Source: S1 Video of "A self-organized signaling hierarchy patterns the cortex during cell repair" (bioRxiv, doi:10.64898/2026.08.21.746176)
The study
The authors wound single Xenopus laevis oocytes with a laser, film the repair response at the cell cortex, and test how the small GTPases Rho and Cdc42 and proteins downstream of Cdc42 are arranged around the wound.

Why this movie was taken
It compares a control cell (left) with a cell expressing RGA-3/4GAP-C2 (right), a Rho-inactivating GAP domain fused to a C2 domain that is recruited from the cytosol to wound edges, so that Rho is targeted only where and when the cell is wounded. Cyan is dTom-rGBD, a probe for active Rho; red is eGFP-wGBD, a probe for active Cdc42. The probes and the fusion protein are made from injected mRNA. Each frame is an average projection of five confocal planes 1 µm apart; frames are 6.7 s apart, for 3 min 34 s in total. No clock is printed. A scale bar is drawn in each panel; its length is not stated for the movie (20 µm in the paper's still images).

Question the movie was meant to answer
How do active Rho and active Cdc42 behave around a wound over time, and does targeting Rho at the wound change this?

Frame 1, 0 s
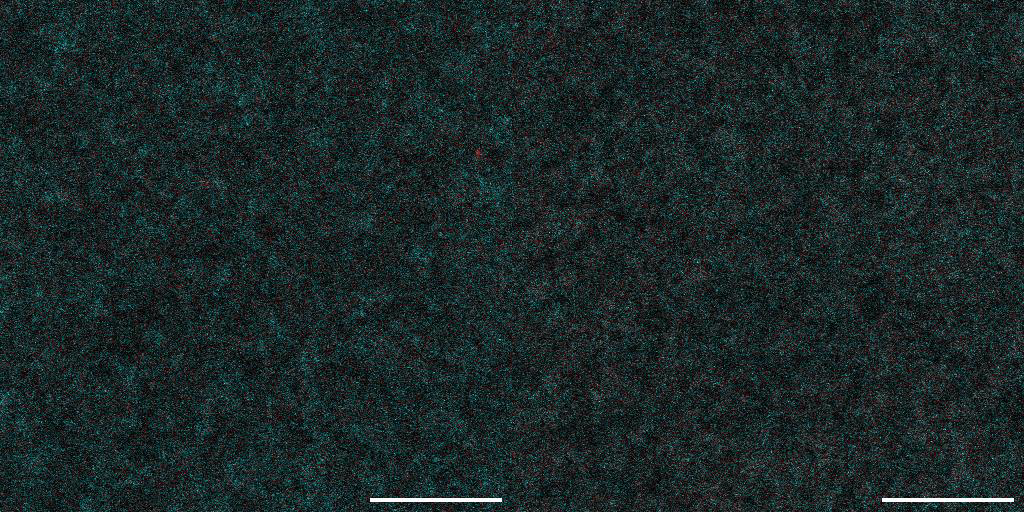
The Xenopus oocyte is a single giant cell whose plasma membrane rests on a thin cortex of actin and myosin-2, and it can repair a hole in this surface. In earlier work on these oocytes, calcium entering through a wound triggered membrane patching and, within tens of seconds, local activation of Rho and Cdc42. The GTPases sorted into concentric zones, Rho inside and Cdc42 around it. Rho drives myosin-2 contraction and Cdc42 drives actin assembly, so together they build a ring that closes inward as the zones move with it. The probes, binding domains that recognise the GTP-bound forms, should concentrate wherever each GTPase is active. The experiment asks what happens when a GAP is brought to the wound edge by its C2 domain to speed GTP hydrolysis on Rho, and whether losing local Rho activity also changes Cdc42.

Both cortices now look at rest: neither shows a hole or a ring, and both probes are dim and spread across the surface. The control's patchy Rho-probe signal may be low basal activity, unbound probe or noise. Its slightly stronger signal than in the GAP-C2 cell could simply reflect mRNA expression, and the fusion should be mostly cytosolic before wounding.

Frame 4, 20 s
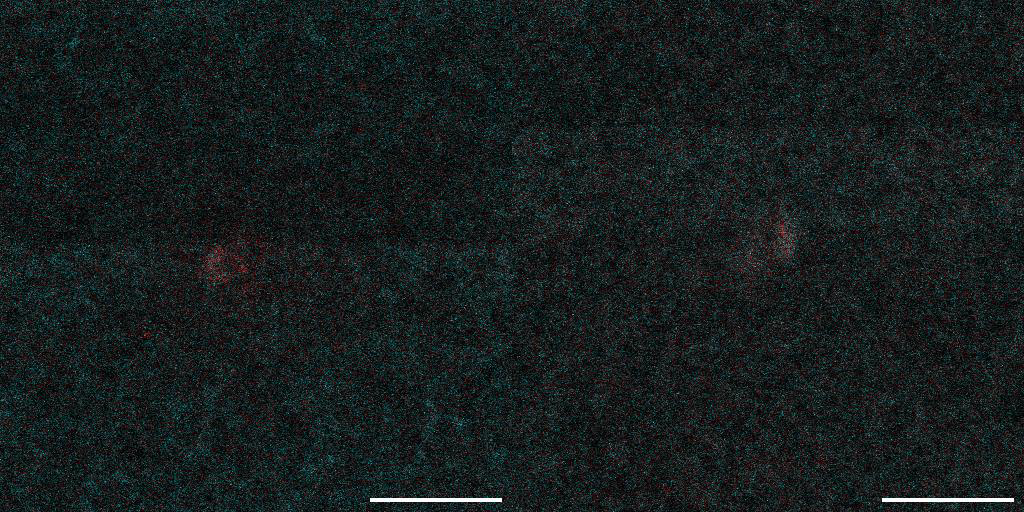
Both oocytes have just been wounded: their cortices stayed quiet through 13 s, and by 20 s each has an irregular bright patch where the laser evidently broke the surface. The scan was disturbed as the laser fired, leaving straight-edged dim bands, so the darker cortex beside the patches is not a loss of GTPase activity.

The patches are compact, without a ring or a clear hole. They are strongest in the Cdc42-probe channel, with some overlap from the Rho-probe channel, especially in the GAP-C2 cell. Seconds after damage, this is more likely light from burned cortex and disrupted cytoplasm than organised Rho or Cdc42 activation, although very early probe recruitment cannot be excluded.

Calcium is probably now flooding in, driving internal membranes to fuse into a patch and drawing the C2 fusion to the wound edge; neither process is labelled here. The cells cannot yet be compared for GTPase response.

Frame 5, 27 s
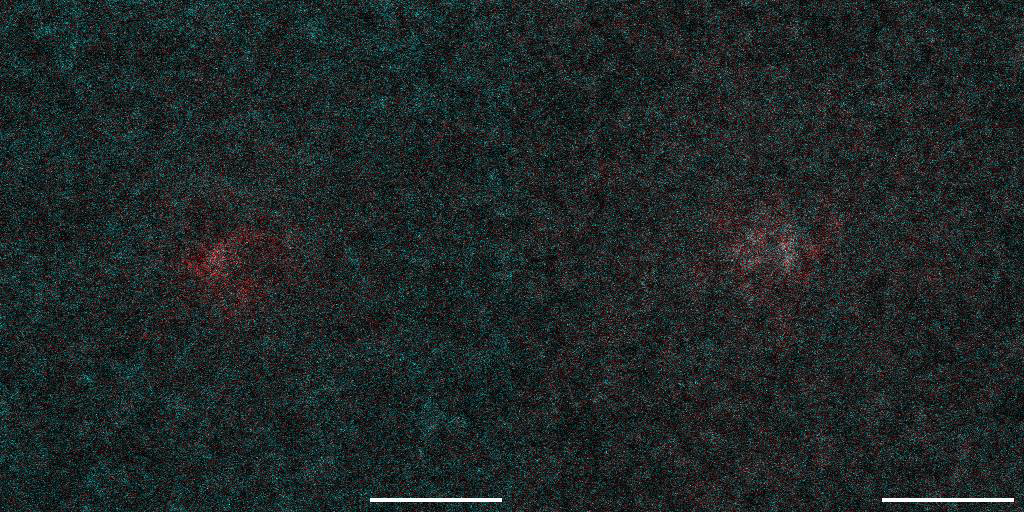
Both oocytes are still in the early phase between damage and an organised GTPase response. In the control, the Cdc42-probe signal has spread from the compact patch at 20 s into a wider, uneven patch with a faint arc extending around a darker area, perhaps the wound interior. This could be the first Cdc42 activation along the wound edge, but probe bound to newly delivered membrane or carried in disturbed cytoplasm would look similar. Its ragged outline is not yet a zone.

The GAP-C2 cell has also gained a diffuse Cdc42-probe halo, around a core where both probes overlap. That shared core more likely reflects damaged material or exposed cytoplasm than active Rho, since it was present almost immediately after wounding.

Neither cell shows a distinct Rho zone. Because the control lacks one too, its absence cannot yet be credited to the GAP. The dim bands have gone, supporting their reading as a scan disturbance.

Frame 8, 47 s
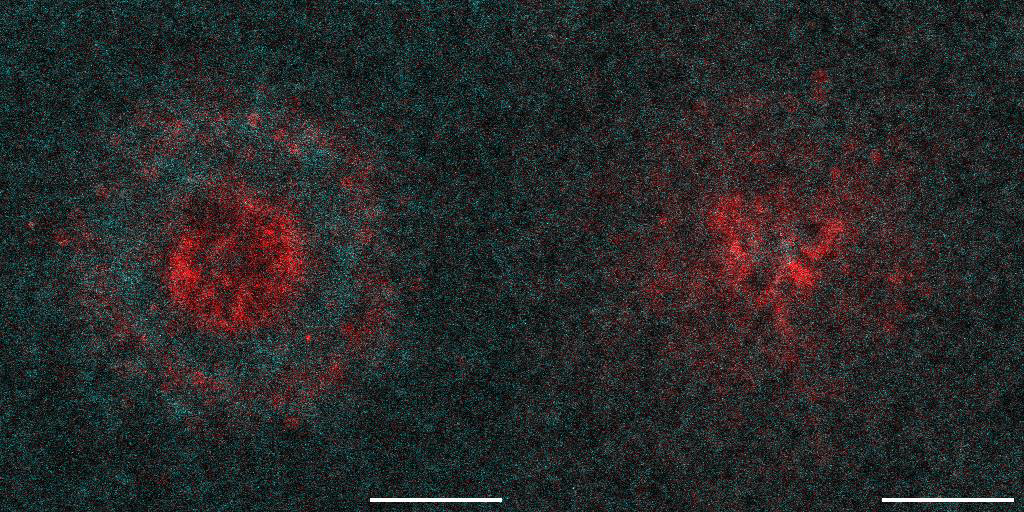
The control oocyte has now sorted its GTPases into concentric zones. Both zones are already faintly present at 40 s, well outside the central patch: a broad band of active Rho and, peaking farther out, a weak ring of active Cdc42. By 47 s both are stronger and still overlap. Neither GTPase clearly leads at this time resolution, so the two are probably switched on together, with local feedback sharpening them; the ring has not visibly closed inward yet.

The strengthening Cdc42-probe signal at the centre lies inside both zones, so the arc I tentatively placed at the wound edge at 27 s was more likely within the wound. Its growth argues against burn light alone; it may be active Cdc42 on newly fused membrane, or probe in accumulated material.

The GAP-C2 cell shows no Rho zone, as expected if the GAP is inactivating Rho, though delay or weaker probe expression remains possible. Its Cdc42-probe signal still rises around the irregular centre as a diffuse halo, with only a hint of a separate outer band. Cdc42 activation thus seems not to require a Rho zone; whether it can sharpen into a ring without one is not yet clear.

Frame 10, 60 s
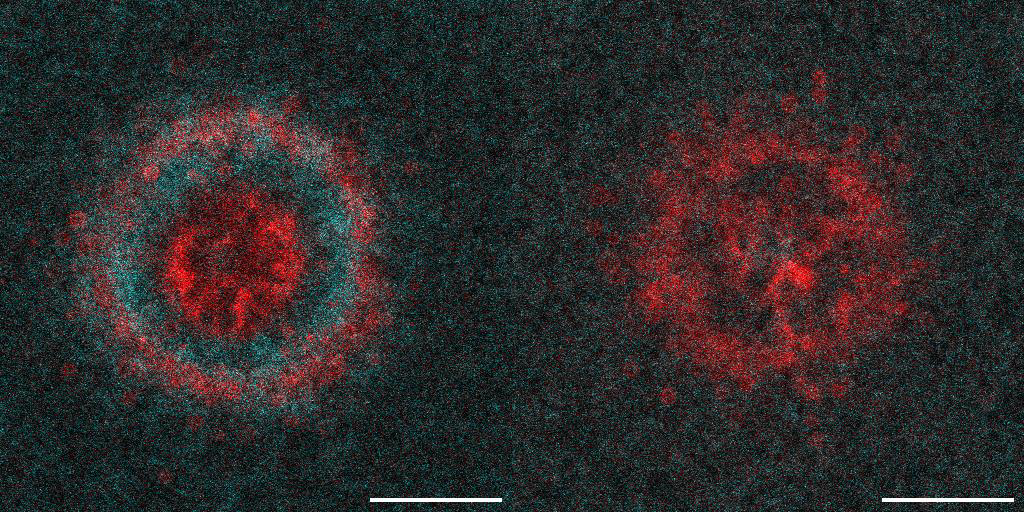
Both oocytes are amplifying their Cdc42 response, but only the control builds a Rho zone with it. In the control, active Rho brightens into a continuous band just inside a strengthening Cdc42 ring, with pale overlap where they meet. The zones sharpen with little inward movement, so local GTPase activation and inactivation probably dominate over contraction. The Cdc42-probe-rich centre stays separate, inside a darker gap.

The GAP-C2 cell still lacks a Rho zone while its Cdc42 response strengthens, making simple delay less likely and supporting local Rho inactivation. Its diffuse halo has become a broad, ragged Cdc42 ring as the central arms begin to fade. A ring can therefore form without a detectable Rho zone, though less sharply.

Its Cdc42 signal reaches radii comparable to the control's Rho band, though wound size may differ. In earlier work the Cdc42 GAP Abr lay just inside the Cdc42 zone, and extra Abr lowered Cdc42 activity (PMC6910828); Abr is thought to be held there by active Rho, so losing that brake could explain the breadth.

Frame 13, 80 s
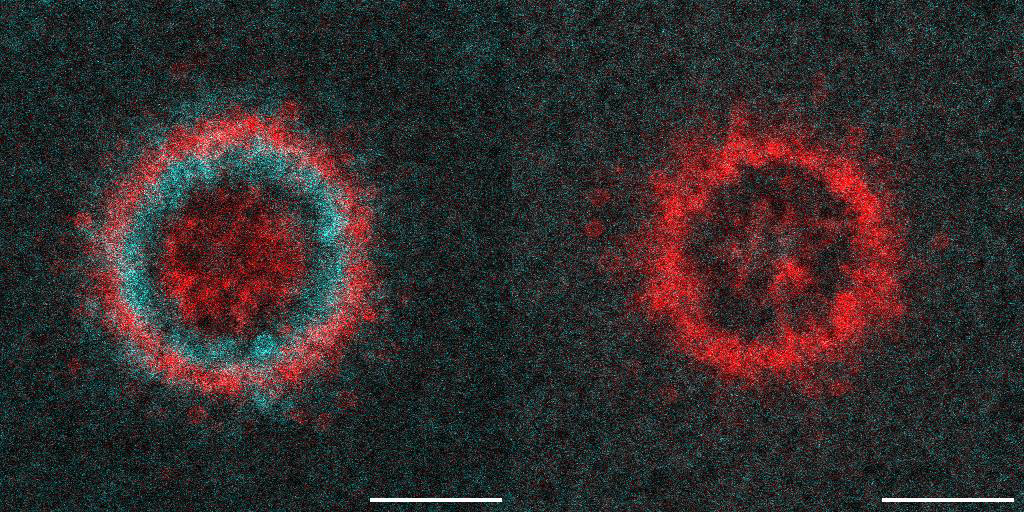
Both oocytes are now concentrating GTPase activity into mature zones, and the control has begun to close. Its active Rho and active Cdc42 brighten steadily into adjoining bands, with a narrower pale overlap. Both rings lose roughly 5-7% of their diameter, and small Cdc42-probe-bearing bodies in the cortex outside them drift toward the wound as well. Loss of activity at the outer margin alone would not move those bodies, so the cortex is probably already being pulled in. The central Cdc42-probe signal starts to fade while the ring brightens, so the two pools behave independently and bleaching alone cannot explain the loss.

The GAP-C2 cell still lacks a Rho zone, yet its Cdc42 ring strengthens, becomes nearly continuous and clears from most of the interior. Much of the raggedness at 60 s was therefore immaturity, and Rho is not essential for excluding Cdc42 from the wound centre; local Cdc42 inactivation or absence of its activators there could suffice. The cleared interior is about as wide as the one inside the control's Rho ring, so the openings are comparable in size. The somewhat broader Cdc42 band lies directly against it, where a Rho zone would be, still compatible with a lost Rho–Abr brake. This ring has barely closed, and bodies outside it scarcely move.

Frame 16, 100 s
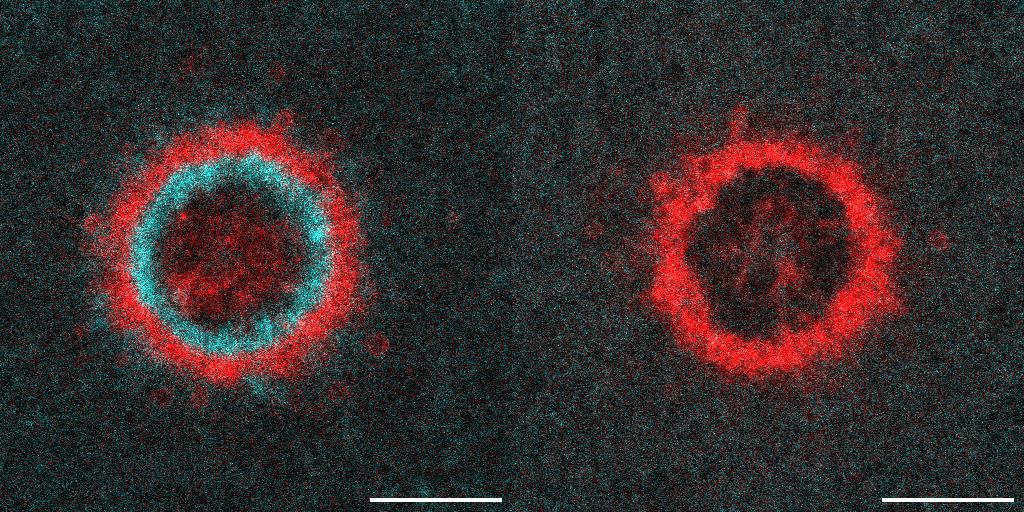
The control oocyte is now separating active Rho from active Cdc42 while both zones move inward. Rho's main band brightens and narrows, mainly by losing its outer part, and its ring loses about 15% of its diameter. The pale overlap at 80 s shrinks to a thin border, and Cdc42's band becomes purer and brighter. A weak outer halo of Rho-probe signal is left at the far border of the Cdc42 zone, so Rho is lowest where Cdc42 is highest. In earlier work active Rho was lost mainly at the trailing edge of its zone and active Cdc42 throughout its zone (PMC6910828), which fits this sharpening; Abr may meanwhile keep Cdc42 out of the Rho zone. Outlying bodies keep drifting inward, so cortical pulling probably adds to this turnover.

The GAP-C2 cell still has no Rho zone. Its Cdc42 ring fills in and brightens, but its inner edge and the bodies outside it stay nearly put, so Cdc42 activation alone is not closing it so far. Weak contraction without Rho-driven myosin-2 is a likely reason. The Cdc42-probe signal at both wound centres keeps fading, as if early wound material is being cleared or inactivated.

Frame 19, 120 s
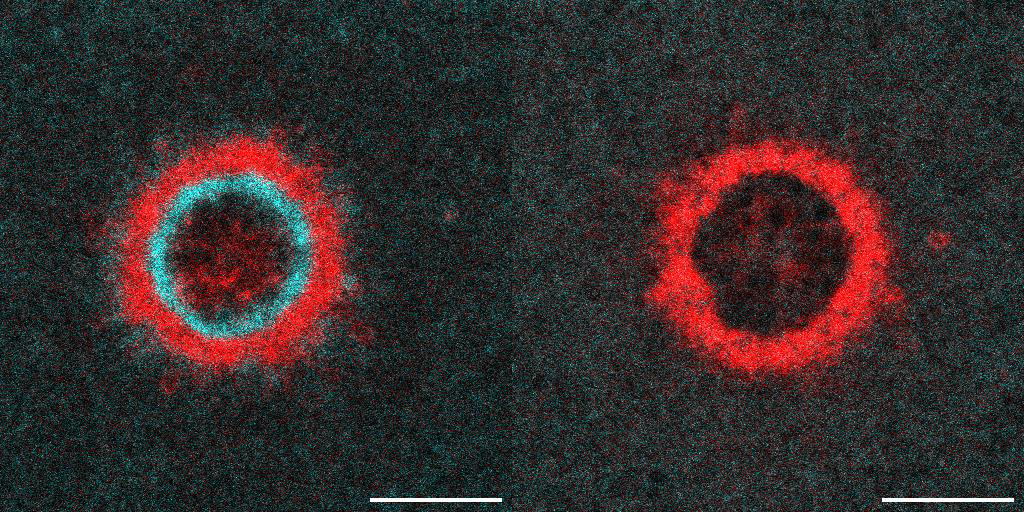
The control oocyte keeps closing steadily. Active Rho contracts into a narrower, more uniform ring, losing nearly a fifth of its diameter in 20 s, at about the same absolute speed as in the previous interval. Active Cdc42 follows, and its inner edge advances slightly more than its outer edge, so the zone broadens a little as it takes over territory Rho has left. That fits new Cdc42 activation behind Rho, outpacing loss of activity within the zone. The weak outer Rho halo is now separated from the main ring by a nearly Rho-free Cdc42 band, and moves in with that band's outer border.

Small Cdc42-probe-bearing bodies just outside the ring, perhaps vesicles, also drift toward the wound, those nearby by roughly as much as the ring. The surrounding cortex is therefore probably being pulled in by actomyosin, in addition to any signalling treadmill.

In the GAP-C2 cell, which still lacks a Rho zone, a similar body at a comparable distance from the wound stays put. Its Cdc42 ring becomes smoother and its inner edge creeps in by only about 6%, perhaps by Cdc42-driven actin assembly or residual contraction. The closure difference is now clear, consistent with lost Rho-driven myosin-2 pull.

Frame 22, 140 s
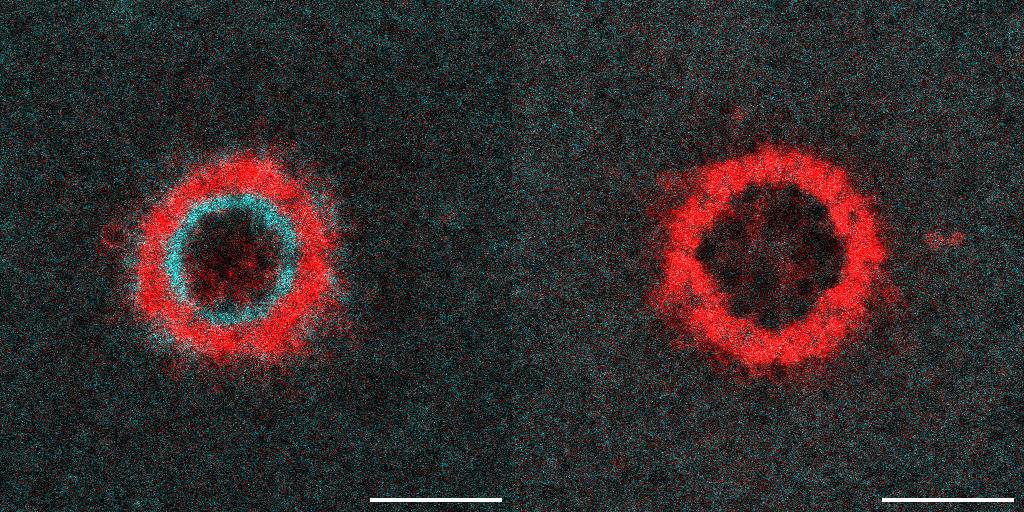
The control oocyte keeps closing its wound at a nearly steady pace. The active Rho ring loses about another fifth of its diameter, while the outer edge of active Cdc42 shrinks by only a little more than half that proportion. Cdc42 therefore keeps moving into cortex that Rho has just left, and its band stays broad and bright. Active Rho in the main ring dims and thins as it moves in, while its weak outer halo does not dim; bleaching is therefore an unlikely cause, and activation may be waning or inactivation at its rear gaining. Contraction continues despite this weaker signal, perhaps because myosin-2 and actin already recruited keep pulling.

The GAP-C2 cell still has no Rho zone. Its Cdc42 ring narrows the cleared interior by roughly a tenth, along a scalloped inner edge, and its outer edge retreats by a similar absolute distance, so the whole band shifts inward. Bodies outside it drift in only a fraction as far as those near the control wound. The Cdc42 zone is therefore probably moving mostly through the cortex, by activation at its front and loss at its rear, with weak pulling at most. Cdc42 thus appears able to advance without detectable Rho, but still more slowly than in the control.

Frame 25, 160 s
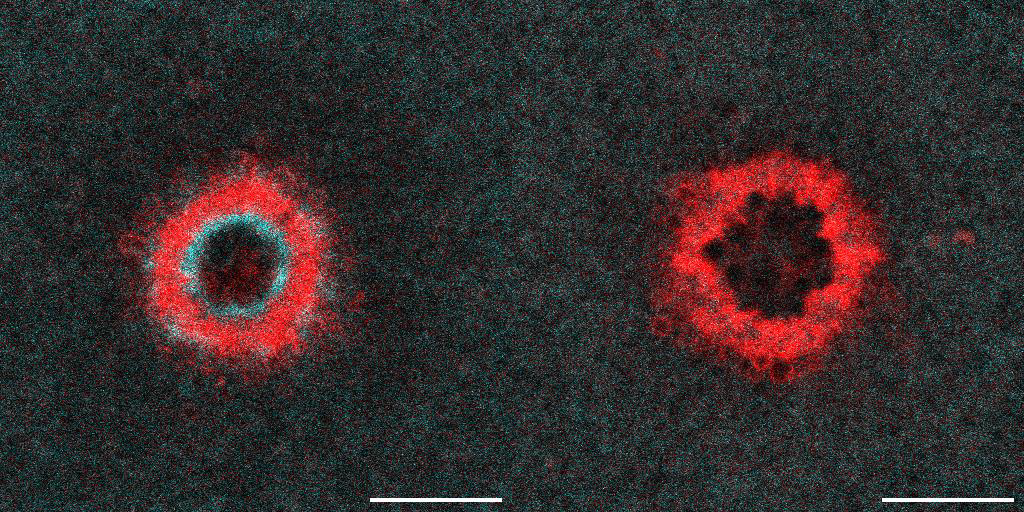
The control oocyte keeps contracting almost as fast as before. Its active Rho ring loses roughly another fifth of its diameter and stays thin and nearly circular, while active Cdc42 fills in behind it and its outer edge shrinks about half as much. A probe-bearing body beside the ring moves inward about as far as the nearby Rho edge, which strengthens the case for cortex being pulled in. The weak outer Rho halo, patchy along the outer Cdc42 border, has become about a third as strong as the main ring, perhaps low residual Rho activity gathered by the moving cortex.

The GAP-C2 cell still has no Rho zone, yet its Cdc42 zone narrows the interior by about 17%, more than in the previous interval. In absolute distance its inner edge now advances about as fast as the control's opening closes. Its outer edge retreats less, so the band widens, and the neighbouring body hardly moves; local advance of Cdc42 still fits better than cortical pulling. The inner edge breaks into deeper lobes, probably because Cdc42-driven growth is uneven without contractile tension to smooth it. Small rounded, probe-rimmed compartments appear along the outer margin. They may be vesicles or membrane folds carrying active Cdc42; in mature eggs Cdc42 is recruited to exocytosing cortical granules (PMC6910828).

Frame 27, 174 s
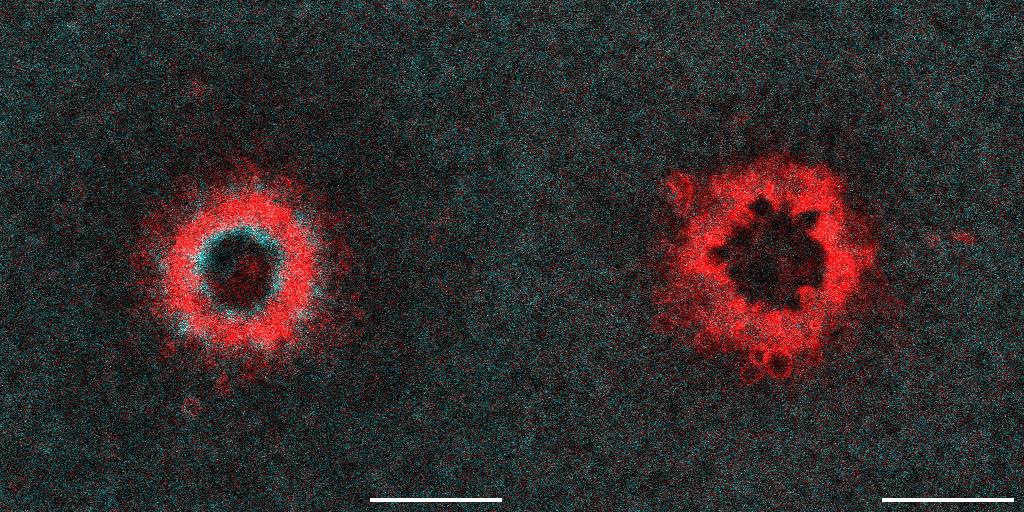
The control oocyte is still closing, but its Rho ring is slowing: it loses only about a tenth of its diameter in 13 s, and its absolute speed falls by more than a third. The outer edge of active Cdc42 now shrinks by slightly more, about 13%, so the Cdc42 band narrows instead of broadening. Loss of Cdc42 activity has probably overtaken new activation behind Rho, while weaker cortical pulling still carries both zones inward. Active Rho fades further and becomes patchy on one side, so the slowing goes along with waning Rho, as expected if Rho sustains contraction. The weak Rho-probe patches outside Cdc42 move in with that border, as expected if they ride on the contracting cortex.

The GAP-C2 cell still lacks a Rho zone. Active Cdc42 narrows the interior by about 14%, advancing between persistent dark lobes, and does so at least as fast in absolute distance as the control's opening closes. Its bright outer border recedes by nearly a tenth as Cdc42 fades there, although the neighbouring body barely moves, so this is probably loss of activity more than cortical pull. Its probe-rimmed compartments persist, and one appears near the control wound too, so such structures are not unique to Rho inhibition.

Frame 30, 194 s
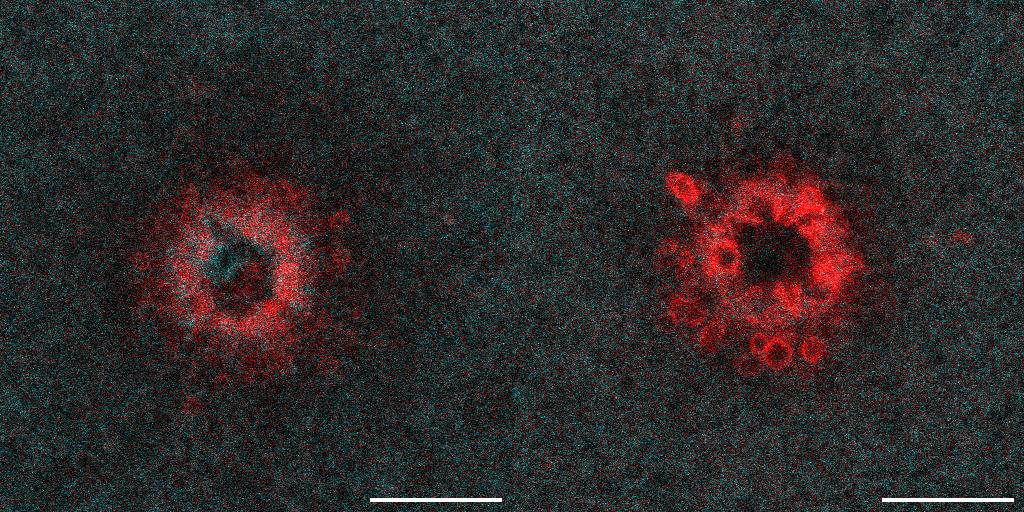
The control oocyte is losing its sharply sorted GTPase zones. The active Rho rim breaks up by 187 s, leaving a diffuse patch inside the wound on one side and overlap across the Cdc42 band. Active Cdc42 dims unevenly, most where that Rho patch lies. Local inactivation may now exceed activation, though cortex moving out of the imaged planes could also dim and blur both zones. The opening narrows by only about 15%, and nearby bodies drift in much less than during fast closure, suggesting that cortical pulling has weakened further as the rim is lost.

The GAP-C2 cell, still without a Rho zone, narrows its interior by over a quarter, now faster than the control. Its Cdc42 signal spreads around the dark lobes, and one becomes a probe-rimmed compartment cut off from the interior, probably enclosed by membrane. The broad Cdc42 band fades from its outer side, making other such compartments prominent. The bodies and compartments outside it drift in slightly, about as far as those near the control, while the inner edge advances three to four times as far. Inward spread of Cdc42 or membrane remodelling therefore still explains most of the closure, with perhaps some weak pulling.

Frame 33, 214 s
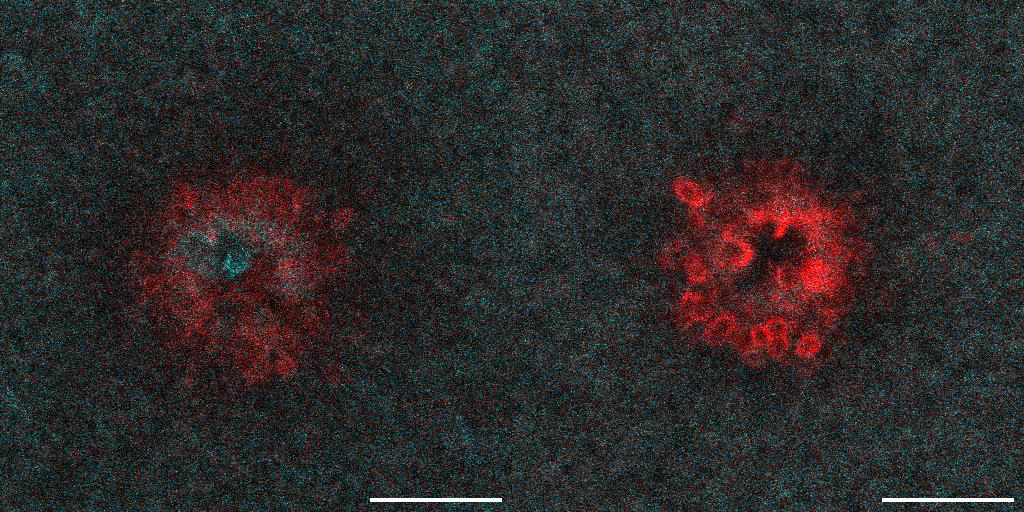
The control oocyte has lost its ordered Rho and Cdc42 rings. The former opening is largely filled, most clearly on one side, and active Rho gathers into a small central patch, weak compared with its earlier ring, with a diffuse lobe beside it. Active Cdc42 dims across a broad, patchy halo whose outer border does not shrink, and nearby bodies show no clear inward movement. Pulling has therefore probably stopped as the wound seals and its GTPases are inactivated, although cortex leaving the imaged planes would look similar.

The GAP-C2 cell, still without a Rho zone, narrows its interior by about a quarter through uneven Cdc42-rich lobes. Several rimmed compartments keep shifting slightly inward with the outer border, so weak pulling, perhaps from Cdc42-driven actin, probably contributes alongside local spread. Overall, Cdc42 forms a strong zone without detectable Rho, but that zone is broader and more irregular and starts inward late. Once moving, its inner edge covers ground about as fast as the control's, though with little of the cortical inflow seen there. That is consistent with Rho supplying early contraction and helping to confine Cdc42, while Cdc42 can advance by another route.

